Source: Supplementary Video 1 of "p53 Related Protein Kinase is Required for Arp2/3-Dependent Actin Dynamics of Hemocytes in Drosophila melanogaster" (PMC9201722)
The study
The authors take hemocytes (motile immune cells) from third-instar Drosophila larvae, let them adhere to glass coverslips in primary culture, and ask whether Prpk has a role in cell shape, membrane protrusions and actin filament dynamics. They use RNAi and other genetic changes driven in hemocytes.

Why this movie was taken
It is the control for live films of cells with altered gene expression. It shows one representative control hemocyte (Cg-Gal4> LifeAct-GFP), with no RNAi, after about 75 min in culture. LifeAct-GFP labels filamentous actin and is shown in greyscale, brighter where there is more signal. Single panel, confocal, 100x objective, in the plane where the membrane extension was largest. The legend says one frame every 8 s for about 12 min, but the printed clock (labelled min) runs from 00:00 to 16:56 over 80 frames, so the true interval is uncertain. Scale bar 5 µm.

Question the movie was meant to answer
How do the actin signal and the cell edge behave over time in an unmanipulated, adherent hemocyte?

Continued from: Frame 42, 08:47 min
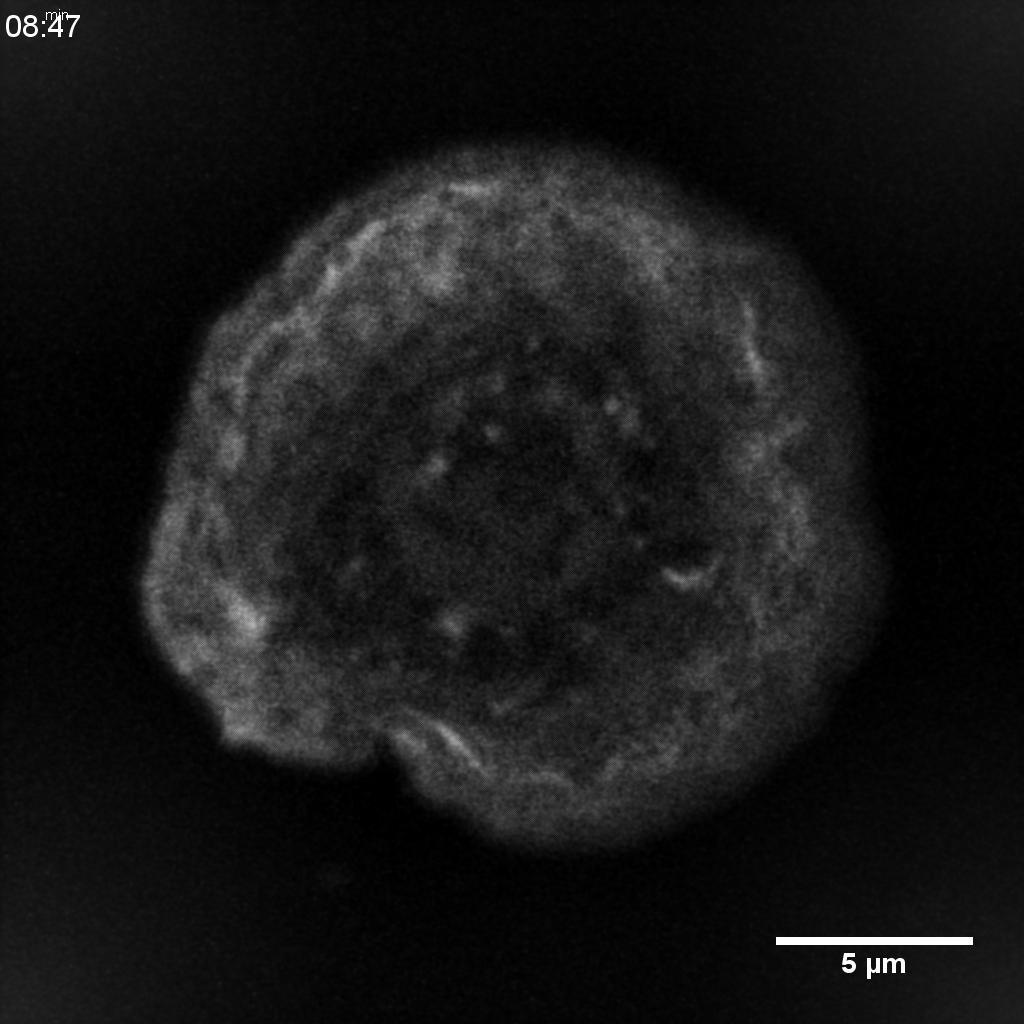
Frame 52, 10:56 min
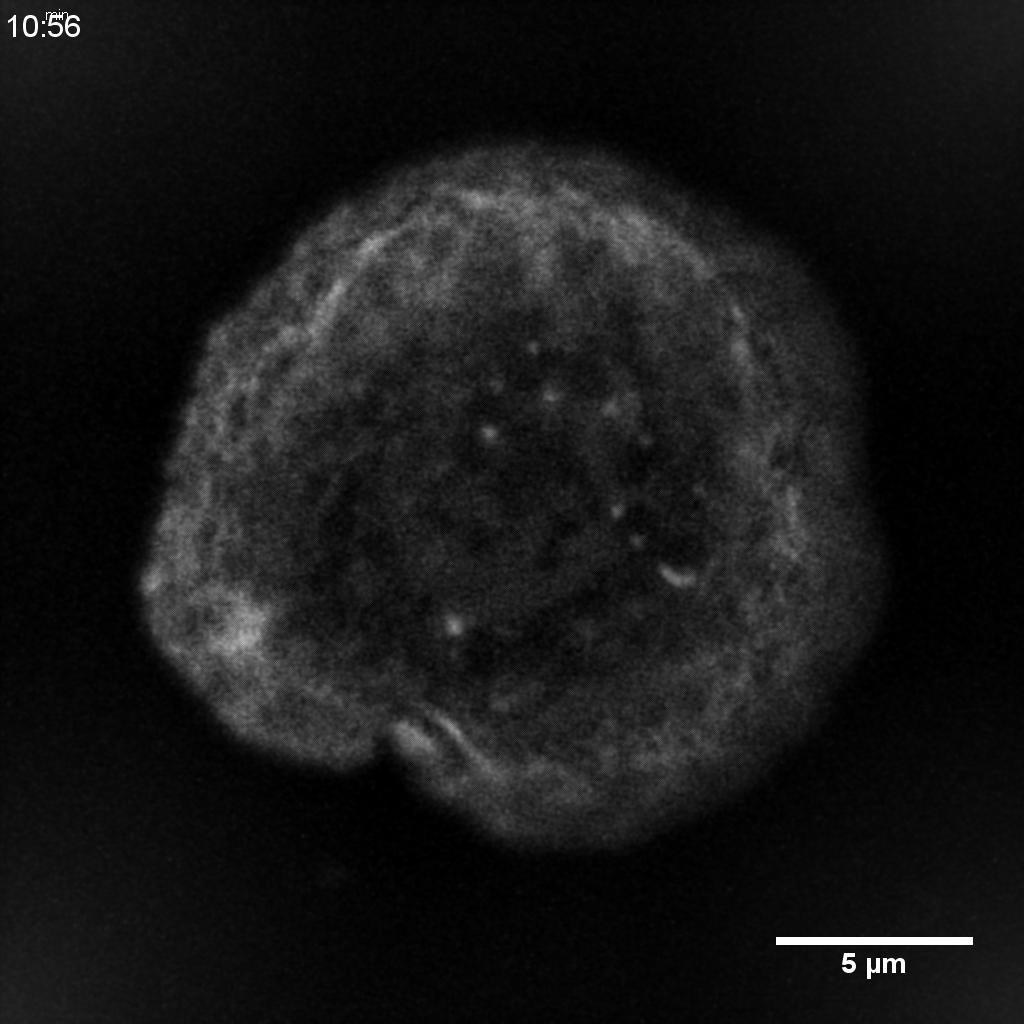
The hemocyte is smoothing its lamellar actin into a longer inner arc while its outline stays nearly fixed. On the cleft-side flank, the kinked border divides in behaviour: the half farther from the cleft straightens into a smooth curve by about 10:17, while the half nearer the cleft frays into a loose mesh. By 10:56 the curve nearly links, through patchier segments, to the oblique line on the opposite shoulder, which has moved inward by only about 0.3 µm. Straightening suggests tension along a bundle, probably from myosin II, although a membrane fold being pulled taut would look similar.

The node broadens again, and the nearby corner rounds off by about 10:17, so that point was short-lived. At the cleft, the lip gains a separate actin patch outside its ridge, consistent with renewed assembly at the edge.

Centrally, one streak fades by about 10:17, while other puncta sharpen or appear, perhaps partly through focus. The crescent shortens but has lasted over four minutes, supporting a long-lived structure.

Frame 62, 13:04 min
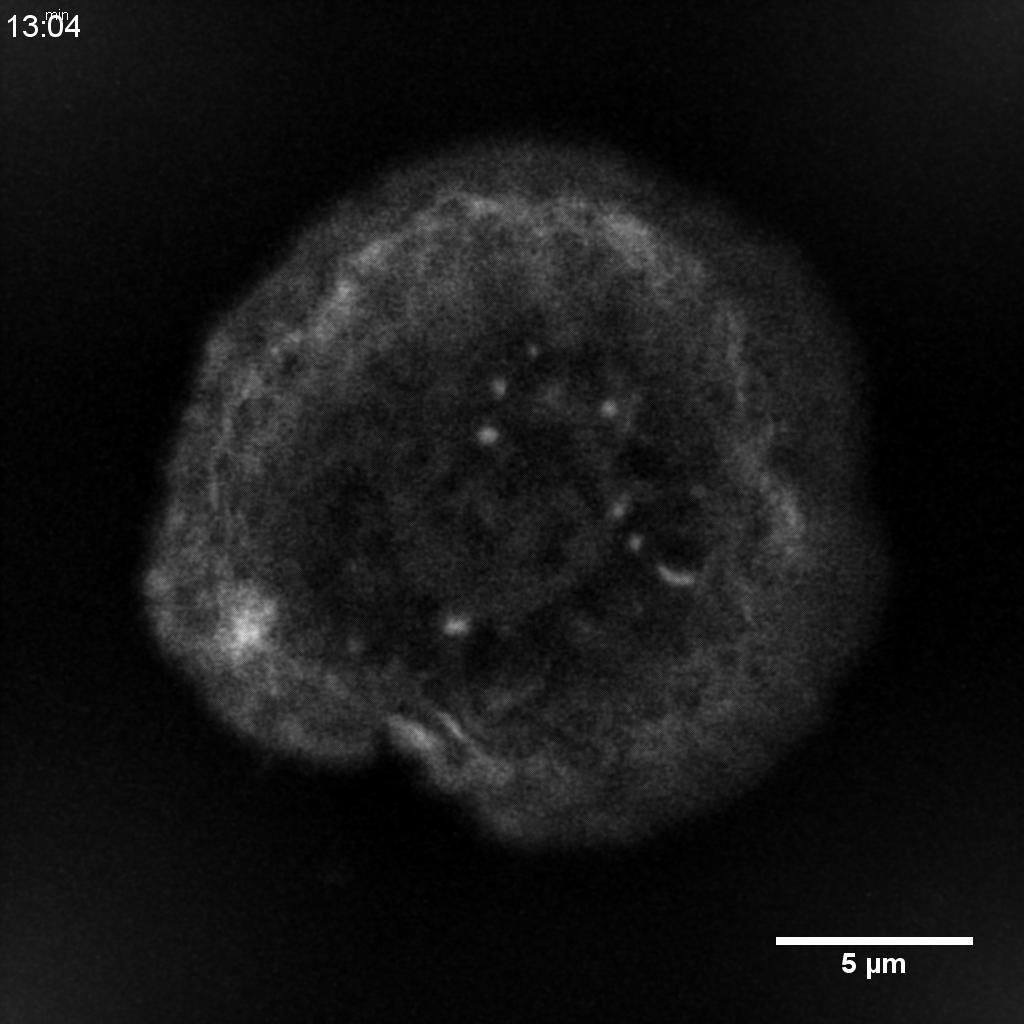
The hemocyte slows the inward movement of its lamellar arc while reorganizing it by sector, again without spreading. On the cleft-side flank, the smooth curve farther from the cleft thickens, turns patchy and advances inward by only about 0.1 µm, and the oblique line on the opposite shoulder broadens while creeping in by about 0.25 µm. Meanwhile the frayed half nearer the cleft gathers by 12:00 into a thin, looping line with small actin-poor gaps beside it. Filaments may thus be bundled and unbundled locally, perhaps as myosin II tension shifts, although folds remain possible. Slowing would be expected if the arc meets the stiffer or thicker region around the cell body, but that is a guess.

The fringe outside the arc dims mainly because the imaging plane rises again between about 11:20 and 12:00. The dimming does not show loss of edge filaments.

The node compacts and strengthens steadily over these two minutes. This contrasts with the dimming around it and favours a site that is repeatedly resupplied, although actin nearer the new plane would also look stronger. The actin patch at the cleft lip also strengthens beside its shortening ridge, yet the cleft stays open.

Several central puncta intensify together, as expected if they lie near the new plane, but one neighbour fades. The crescent has now lasted over six minutes.

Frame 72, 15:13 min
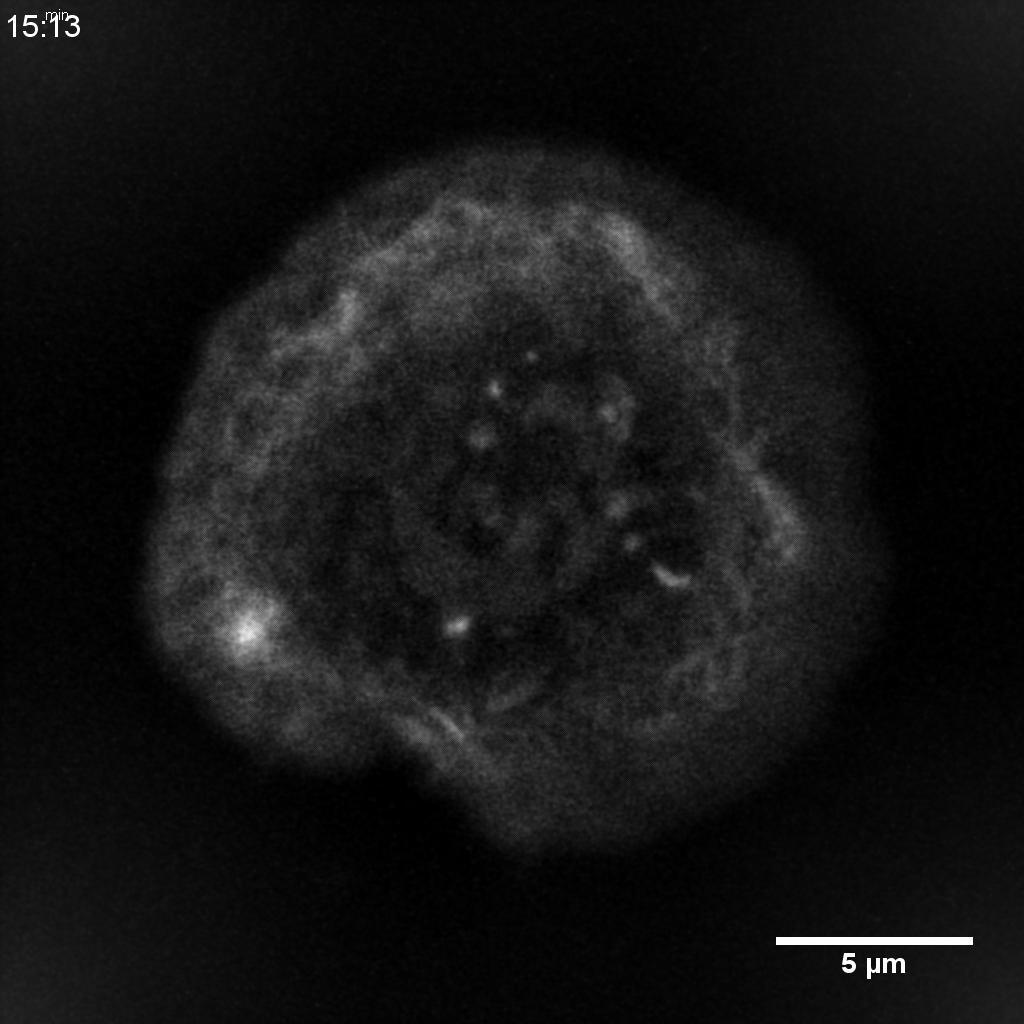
The hemocyte redistributes its inner arc again, gathering filaments on the side away from the cleft while the near half loosens. The thin looping line on the cleft-side flank disperses into a diffuse mesh, so it lasted only about three minutes. Farther along, the curve kinks around a dense knot instead of staying taut, and moves inward by about 0.2 µm. Across the cell, patchy strands join by about 14:34 into a sharper, angled border. The oblique line on the opposite shoulder frays and dims, while a new, denser segment sharpens beside it, so part of the arc is being replaced. Local bundling under myosin II tension could explain this, as could folds.

The node contracts to a compact core and brightens further, again suggesting a resupplied or anchored site. The patch at the cleft lip fades, but the cleft persists, so that assembly was transient and produced no lasting advance.

The margin blurs as the outline and interior of the probable nucleus become clearer, so the plane now cuts higher through the cell body; this may also explain one punctum's dimming and another's halo, and some of the mesh's loosening. The crescent remains sharp after more than eight minutes, consistent with actin on a long-lived compartment.

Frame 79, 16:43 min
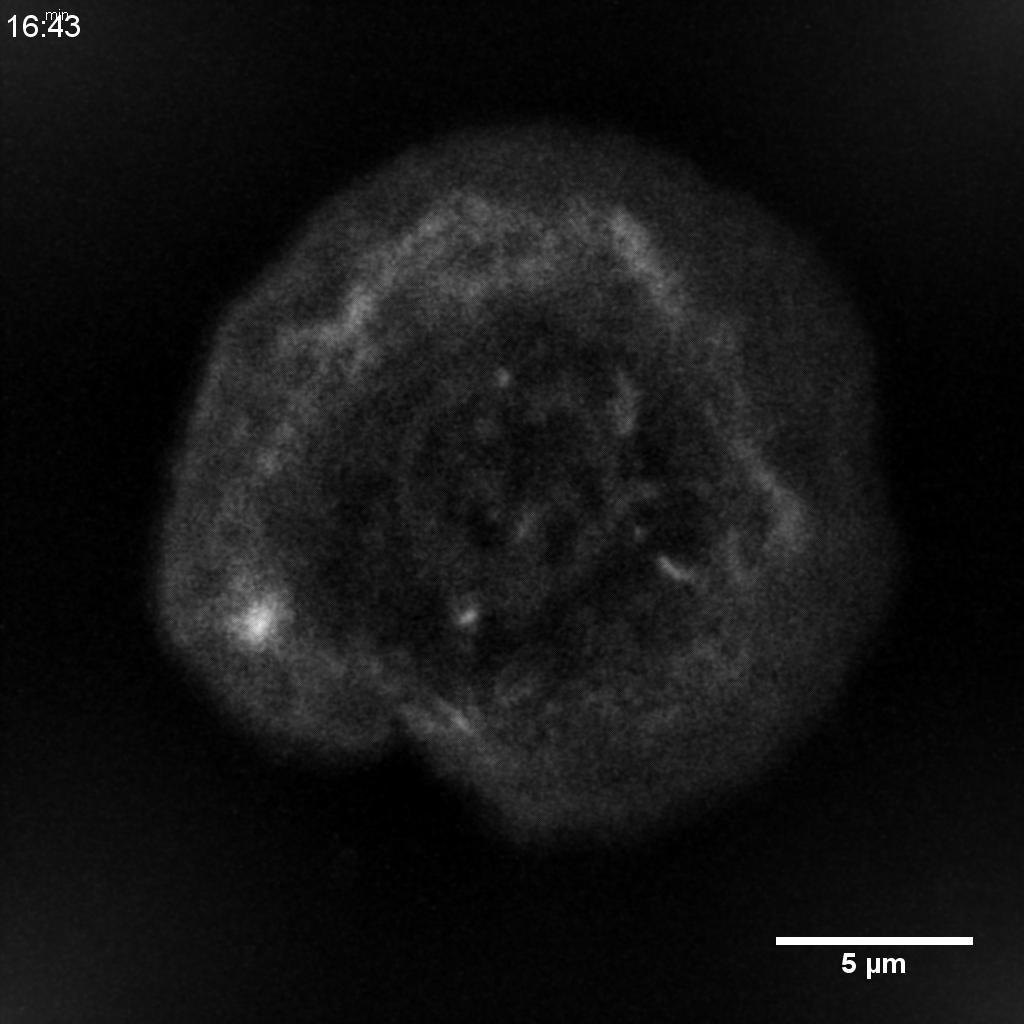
The hemocyte's inner arc again appears continuous along its near half. On the cleft-side flank, the loose mesh gives way from about 15:39 to a band running from the dense knot toward the node, clearest around 16:17. Local bundling, probably helped by myosin II, would explain this. The imaging plane also rises sharply around 15:26–15:52, however, so the band may instead be a higher part of the same arc or a fold on the upper surface. Across the cell, the angled border softens and its strands nearest the lower lobe disperse, which the focus change could also produce. The evenly dim fringe outside the arc is the thin lamella out of focus, not an edge emptied of actin.

The node is the steadier observation: it stays compact and dense while its surroundings dim, and its shift of about 0.3 µm is shared by a nearby punctum, so it is drift. This again supports an anchored or resupplied site, and one that extends upward from the glass. The thin ridge at the cleft lip blurs into a patch, but the cleft stays open.

Several other central puncta fade as the plane moves. The crescent has lasted about ten minutes while turning slightly and drifting toward the probable nucleus, as a vesicle-bound structure might. The nearly fixed footprint thus continues to conceal slow actin remodelling in this control cell.

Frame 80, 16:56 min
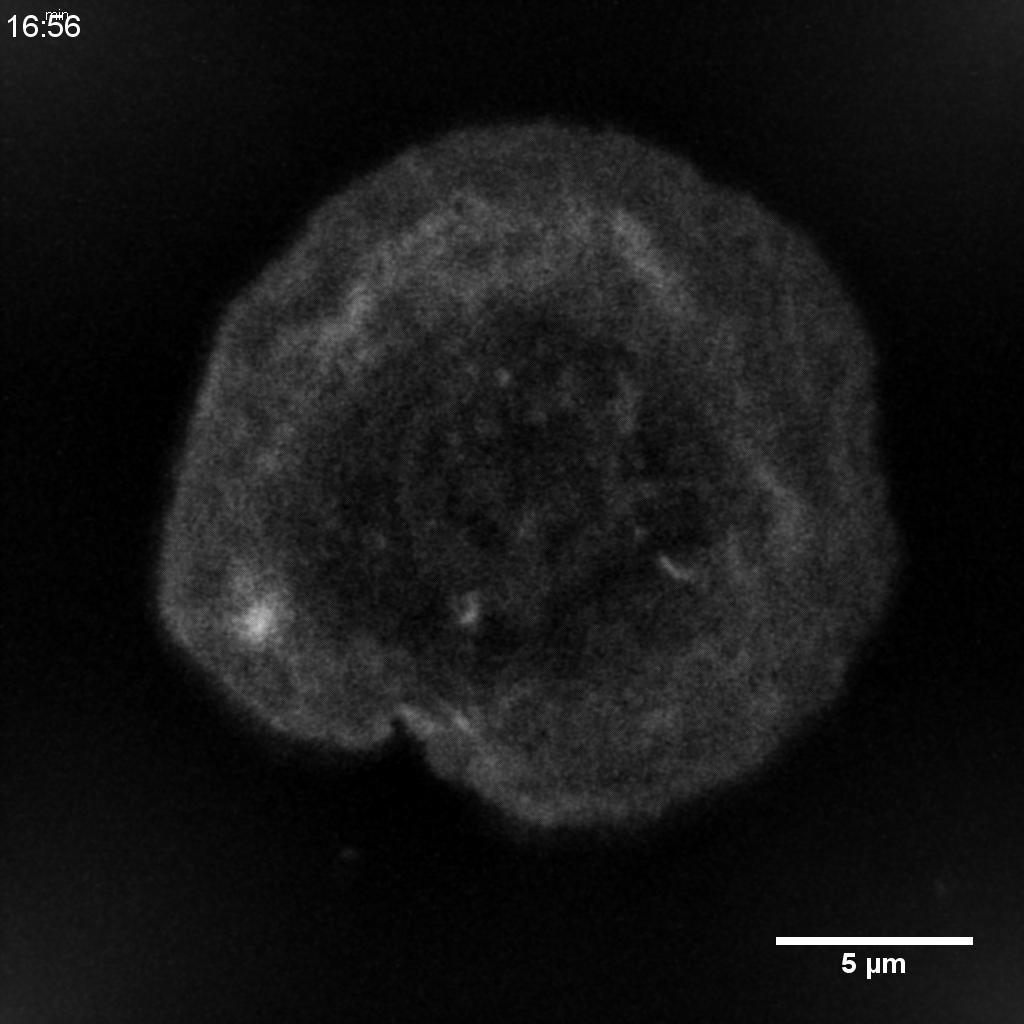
The hemocyte shows no change in these last 13 s that can be read as biology. The running average appears to wrap around the end of the film, so this frame mixes in the sharply focused cell from the start. The particles on the glass, the crisp margin and the fine outer meshwork with strands parallel to the edge belong to those opening frames. Neither a return of focus to the glass nor a rebuilding of edge actin can be inferred, and the dimmer inner arc does not show where the arc lies in height. The node and crescent remain because the closing frames still dominate the mixture.

Over the movie, this control cell keeps a nearly fixed footprint and an open cleft while arcs and ridges of lamellar actin move inward at about 0.1–0.3 µm/min by the printed clock and are renewed behind a held edge. That is consistent with assembly at the edge balanced by inward flow and disassembly, although neither assembly nor disassembly was measured here. The later dimming of the outer lamella mainly reflects the rise of the imaging plane away from the glass.

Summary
This spread hemocyte holds its adherent shape while lamellar actin moves slowly inward. In such cells, Arp2/3 assembly typically pushes the edge outward, while retrograde flow and disassembly offset it. From 00:25 to 05:34, with focus steady on the glass, the edge stays within about 0.2 µm and the disc about 18 µm wide, with the cleft open. Over the same minutes, rim segments thicken, and arcs parallel to the edge travel inward at about 0.2–0.3 µm/min. New ridges then peel from the flank and cleft lip (06:13–08:47) and move in more slowly, joining a changing inner arc. The speeds fit the slow lamellar zone described in spread mammalian cells (0.05–2.5 µm/min, PMC2535565). Myosin II may drive this movement, but membrane folds are not excluded.

Two imaging effects limit the reading. From about 06:00 the plane rises off the glass and into the cell body, so the dim outer fringe and some of the arc's gains and losses are optical. The film also appears to be a running average that wraps around its ends, so 00:00 and 16:56 mix start and finish. The corner that rounds off by 00:51 lies outside that mixing and is real.

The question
The movie answers this partly. The edge of this control hemocyte is broad, smooth to slightly scalloped and without visible filopodia, with local changes of a few tenths of a micrometre and no net spreading or migration (compare 01:55 and 05:47). Edge behaviour after about 06:38 is poorly resolved. LifeAct shifts from a broad mesh with rim segments (01:55), through a transverse arc (05:34), to ridges and an arc behind a defocused fringe (13:04–16:43).

One cell in one plane cannot give assembly or turnover rates, or normal variation. Flow of micrometres per minute, as in embryonic hemocytes (3.2 ± 1.8 µm/min, PMC4398973), would be smeared by the averaging, so it is not excluded. The speeds use the printed clock and would be about 1.6 times higher at the legend's 8 s interval. The frames at 00:00 and 16:56 should be excluded.

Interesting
1. The node behind the lobe beside the cleft is evident by 03:25 and persists to 16:43. It moves by no more than about 0.2 µm beyond drift while arcs pass inward, and becomes denser after about 11:20. It could be an adhesion-linked or resupplied contractile site. I am fairly sure it persists, but unsure of its identity or how much focus adds to its brightening. Imaging it with talin or myosin II markers in z-stacks, plus LifeAct FRAP, would distinguish anchoring from resupply.

2. The central crescent lasts about ten minutes, from roughly 06:38 to 16:43, and grows out of a streak visible from about 02:30. It could be actin partly enclosing a phagosome or macropinosome. Persistence is clear, identity is a guess, and trapped reporter is possible. Dextran uptake, Rab5/Rab7 markers and phalloidin staining could test this.

3. Bands detach from the edge and creep inward: about 1 µm for the flank's inner arc between 01:55 and 06:13, and about 0.9 µm for the oblique shoulder line between 06:38 and 13:04. Movement before 05:47 is secure; later shifts may include sectioning of a sloping surface. They could be slow flow, bundles or folds. Myosin II and membrane markers in fast, unaveraged z-stacks, with speckle tracking and myosin inhibition, would separate these.

